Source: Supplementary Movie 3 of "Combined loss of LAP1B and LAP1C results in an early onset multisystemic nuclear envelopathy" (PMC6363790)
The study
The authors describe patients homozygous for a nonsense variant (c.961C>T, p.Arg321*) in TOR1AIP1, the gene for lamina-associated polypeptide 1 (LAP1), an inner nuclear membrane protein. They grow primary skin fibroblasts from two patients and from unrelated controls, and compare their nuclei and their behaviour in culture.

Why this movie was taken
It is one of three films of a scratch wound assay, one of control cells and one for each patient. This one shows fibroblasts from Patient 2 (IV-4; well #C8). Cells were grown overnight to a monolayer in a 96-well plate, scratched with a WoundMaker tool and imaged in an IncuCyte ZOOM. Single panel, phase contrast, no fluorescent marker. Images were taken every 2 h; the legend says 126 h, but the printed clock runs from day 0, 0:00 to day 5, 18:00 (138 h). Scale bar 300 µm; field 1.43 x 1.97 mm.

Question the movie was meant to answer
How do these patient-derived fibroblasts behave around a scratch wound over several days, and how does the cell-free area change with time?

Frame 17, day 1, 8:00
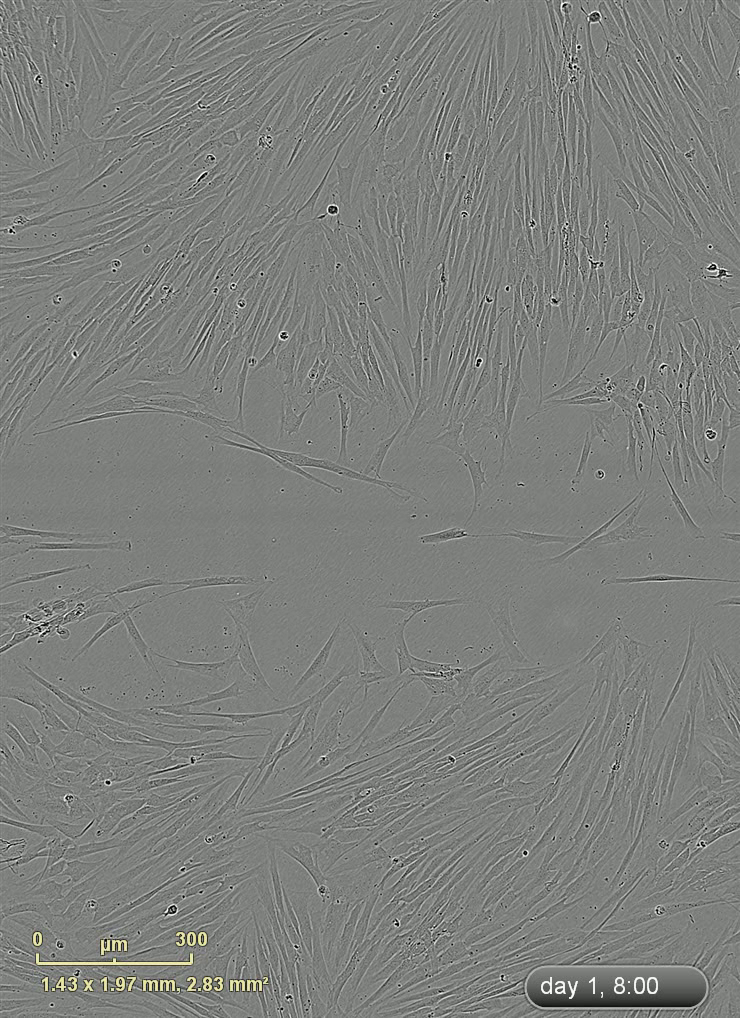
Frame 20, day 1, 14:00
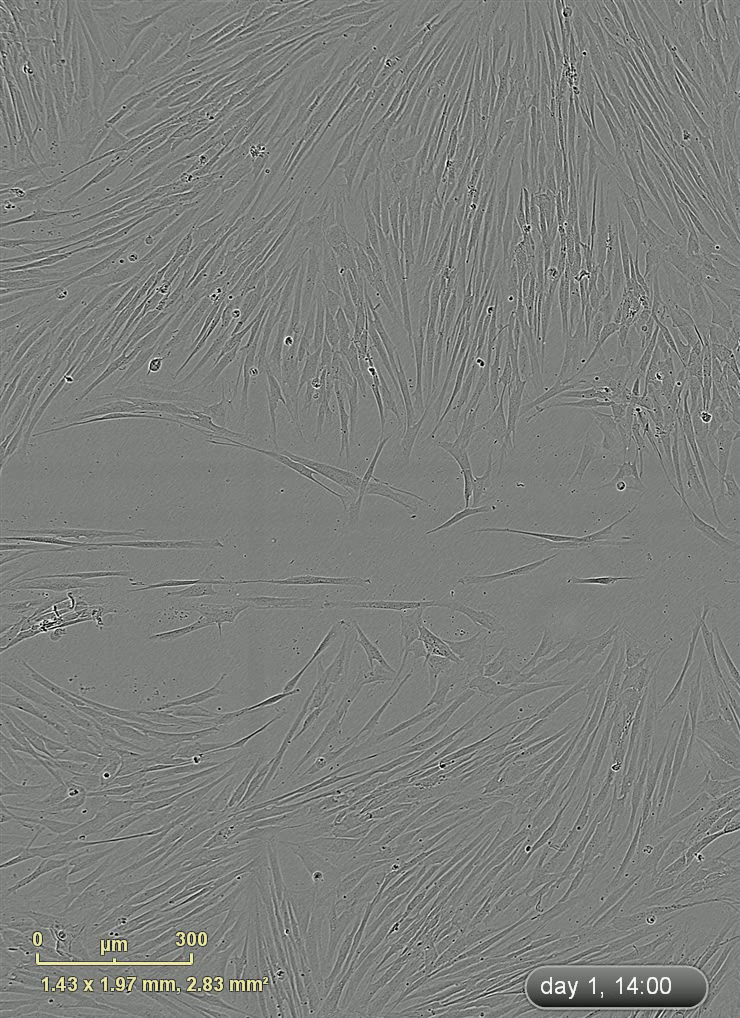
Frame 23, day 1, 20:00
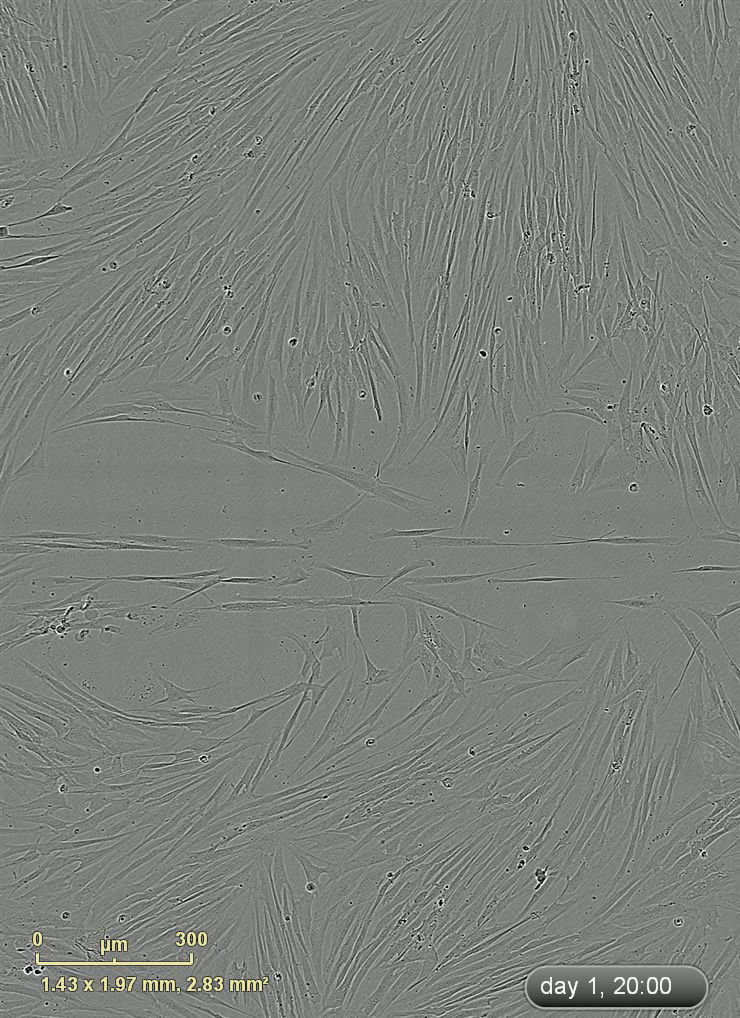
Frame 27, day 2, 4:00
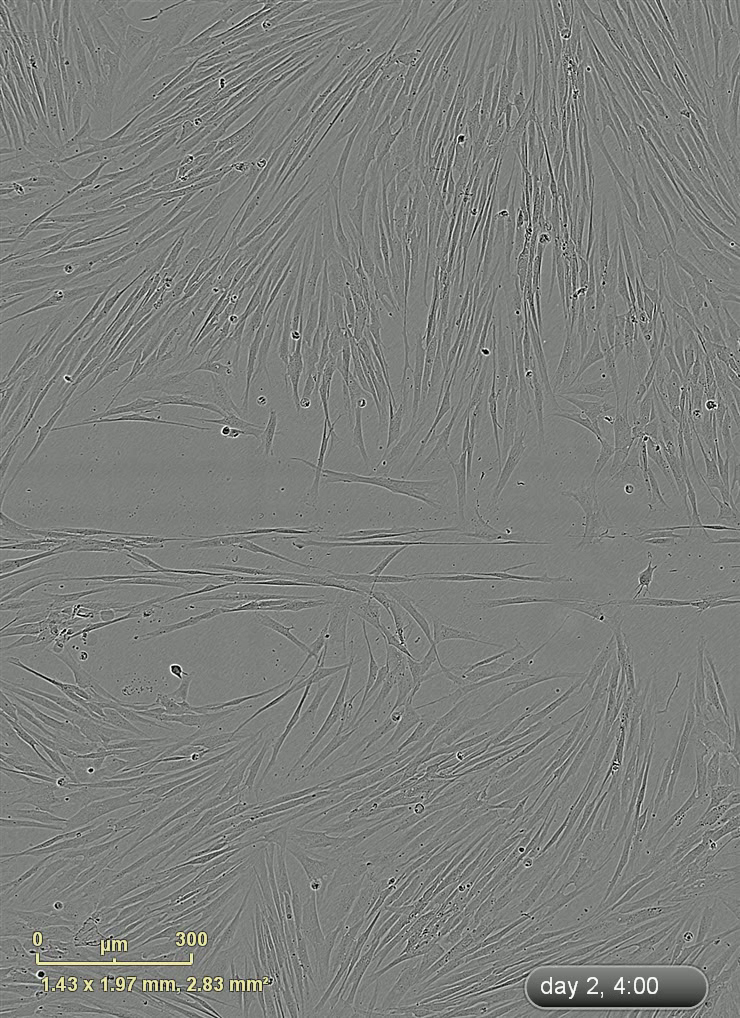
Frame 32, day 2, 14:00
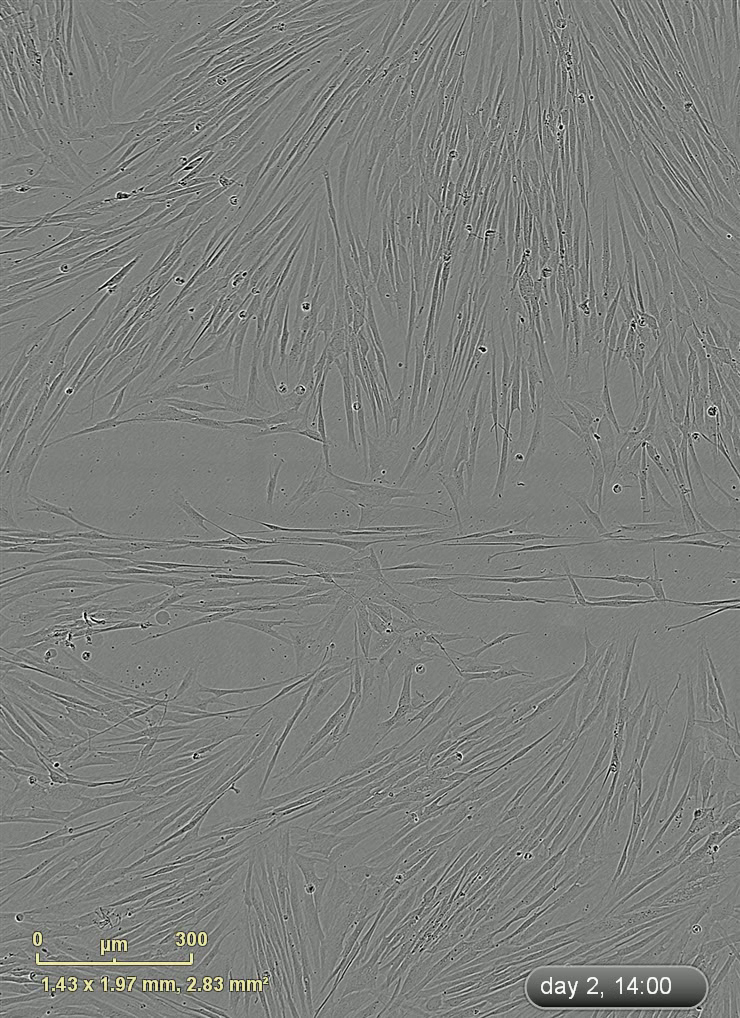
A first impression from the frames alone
The central cells settle along fixed, nearly straight lines that run the length of the wound. Seen: from early day 1, spindles enter from opposite ends of the field already lying along the wound, at roughly matching levels. The outermost file becomes a nearly straight line across the field. It stays at about the same place from late day 1 or day 2 to the end, while new cells mainly fill the band behind it. Established: fibroblasts align to grooves, matrix lines and each other. Inference: a self-organised front should wander and curve, so a straight, pinned line set up from both ends suggests a persistent physical or matrix cue left by the tool. If so, part of the apparent closure delay belongs to the substrate and not to the genotype. The notes propose guidance by tool tracks as a guess; the new evidence is the matching levels, straightness and immobility of the line.

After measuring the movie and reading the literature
Fixed unseen lines steer cells in one scratch
In one of three filmed wells, cells entering part of a bare scratch lay along straight, unmoving lines parallel to it, which suggests that they followed marks on the dish, although no mark could be seen.

What is untested comes first. These files cannot show the surface of the dish, and the one search for a mark in the empty plastic found none. The pattern appears in one of three filmed wells. Its cause is therefore inferred.

What is seen is clear. Fibroblasts entering a scratch normally spread inward from both edges. In this Patient 2 well, a strip about 170 µm wide near mid-wound behaves differently. While cells were sparse, 49 of 61 object-frames inside it lay within 15 degrees of the scratch direction, against 2 of 20 above and 5 of 36 below. Orientation order switches from -0.16 to 0.91 within about 40 µm. Three files form with gaps between them. The outermost is straight to about 6 µm over most of the field, though irregular at the right end, and drifts only 1.8 µm per day.

Isolated cells are the best evidence on cause. With no segmented neighbour within 29 µm, 16 of 18 object-frames were already aligned, representing about nine distinct objects. At least two spindles from above and one cell from below were seen to turn along a level. A fixed feature on the dish explains this better than mutual alignment. A mark from the scratching pin is the natural candidate, because the lines parallel the scratch, but a plate defect would look the same.

Several results go against the reading. At least one spindle crossed the first line before flattening near the second. Matching levels failed in the outermost strips early on, and Patient 1's edge band passes most of the same tests although it curves and migrates. The control has no band. If tool marks are responsible, they vary between wells.

The further claim, that part of the closure delay belongs to the substrate, is not supported. The upper front slowed 110-190 µm short of the line, and the lined strip filled faster than its surroundings. The motility defect also appears without a scratch, and LAP1 improves closure in Patient 1 cells. One well cannot show a net cost.

The paper does not discuss alignment in the passages read, although its 52 h mask shows the straight edge. Scratch-made parallel grooves have been measured by AFM with no closure penalty, and human fibroblasts follow grooves. What is new is a filmed well that looks like the two combined. AFM of scratched wells, and fresh cells seeded on scratched, emptied plastic, would settle it.

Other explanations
1. Self-organised alignment of spindle fibroblasts to each other or to the wound edge: ~18%.
For: Patient 1 forms an aligned band at its edge without fixed lines, and its levels also match across thirds; most band cells in Patient 2 do have close neighbours (43 of 61 object-frames).
Against: mid-wound position; 16 of 18 isolated object-frames already aligned; sharp fixed boundary (SD 2.4 px against 6.8 px and 3x faster drift in Patient 1). It probably thickens the band later.

2. A mark in the plate unrelated to scratching: ~10%, counted within the 75%.
Predicts the same cell behaviour. Direction and mid-wound position favour the tool but cannot exclude it.

3. Image artefact: <1%.
Background stripes occur in all three movies, one abutting the band, but the other two show no alignment at theirs.

4. Genotype-specific behaviour: cannot be judged, ~5%.
One well per line, and absent from Patient 1, who carries the same mutation.

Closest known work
Nearest: PMC6718675 (passages opened). AFM after scratching found relief of 160 nm (pipette tip) and 250 nm (magnet), against 40 nm unscratched, "with grooves parallel to the orientation of the scratch"; the authors concluded that this did not impede closure. Same: tool-made parallel grooves in a scratch assay. Differs: another tool, and the retrieved passages show no cells following grooves.

PMC10709656 (passages opened). Hs27 fibroblasts elongate and align along grooves 330-1000 nm deep. Same: the mechanism in human fibroblasts. Differs: designed grooves, deeper than those measured after scratching.

PMC521074 (passages opened). Pin-array scratch in 384-well plates; no groove guidance in the retrieved passages.

PMC10372565 (title and abstract only). Fibroblast monolayers on micron-sized ridges.

PMC12731330 (abstract only). Lists matrix damage as a scratch assay limitation.

Searches for alignment along WoundMaker marks found none. What is left as new: one filmed well in which cells behave as if following such marks for days.

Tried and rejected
- Faint lines in the empty wound (mean of frames 1-9, tilt scan): only background stripes, common to all movies.
- Left/right level matching: not significant in outer strips at frames 14-20 and not for one coarse pair at frames 15-20; significant for thirds later, but so are most of Patient 1's. Dropped as decisive evidence.
- The idea that the line is a barrier: the upper front slows before reaching it, and at least one spindle crosses the first level.
- The claim that every arriving cell turns on contact: narrowed to counts. 12 of 61 object-frames in the band, and 2 of 18 isolated ones, were more than 15 degrees off.
- Isolated objects outside the band are too few (2 and 4) to serve as a strong comparison.
- Coverage was not compared between movies: the threshold saturates at ~0.65 in the low-contrast control.
- The paper's "10 µm" scratch width does not fit the movies, where the gap is ~360-370 px or ~700 µm. Reporting slip only.

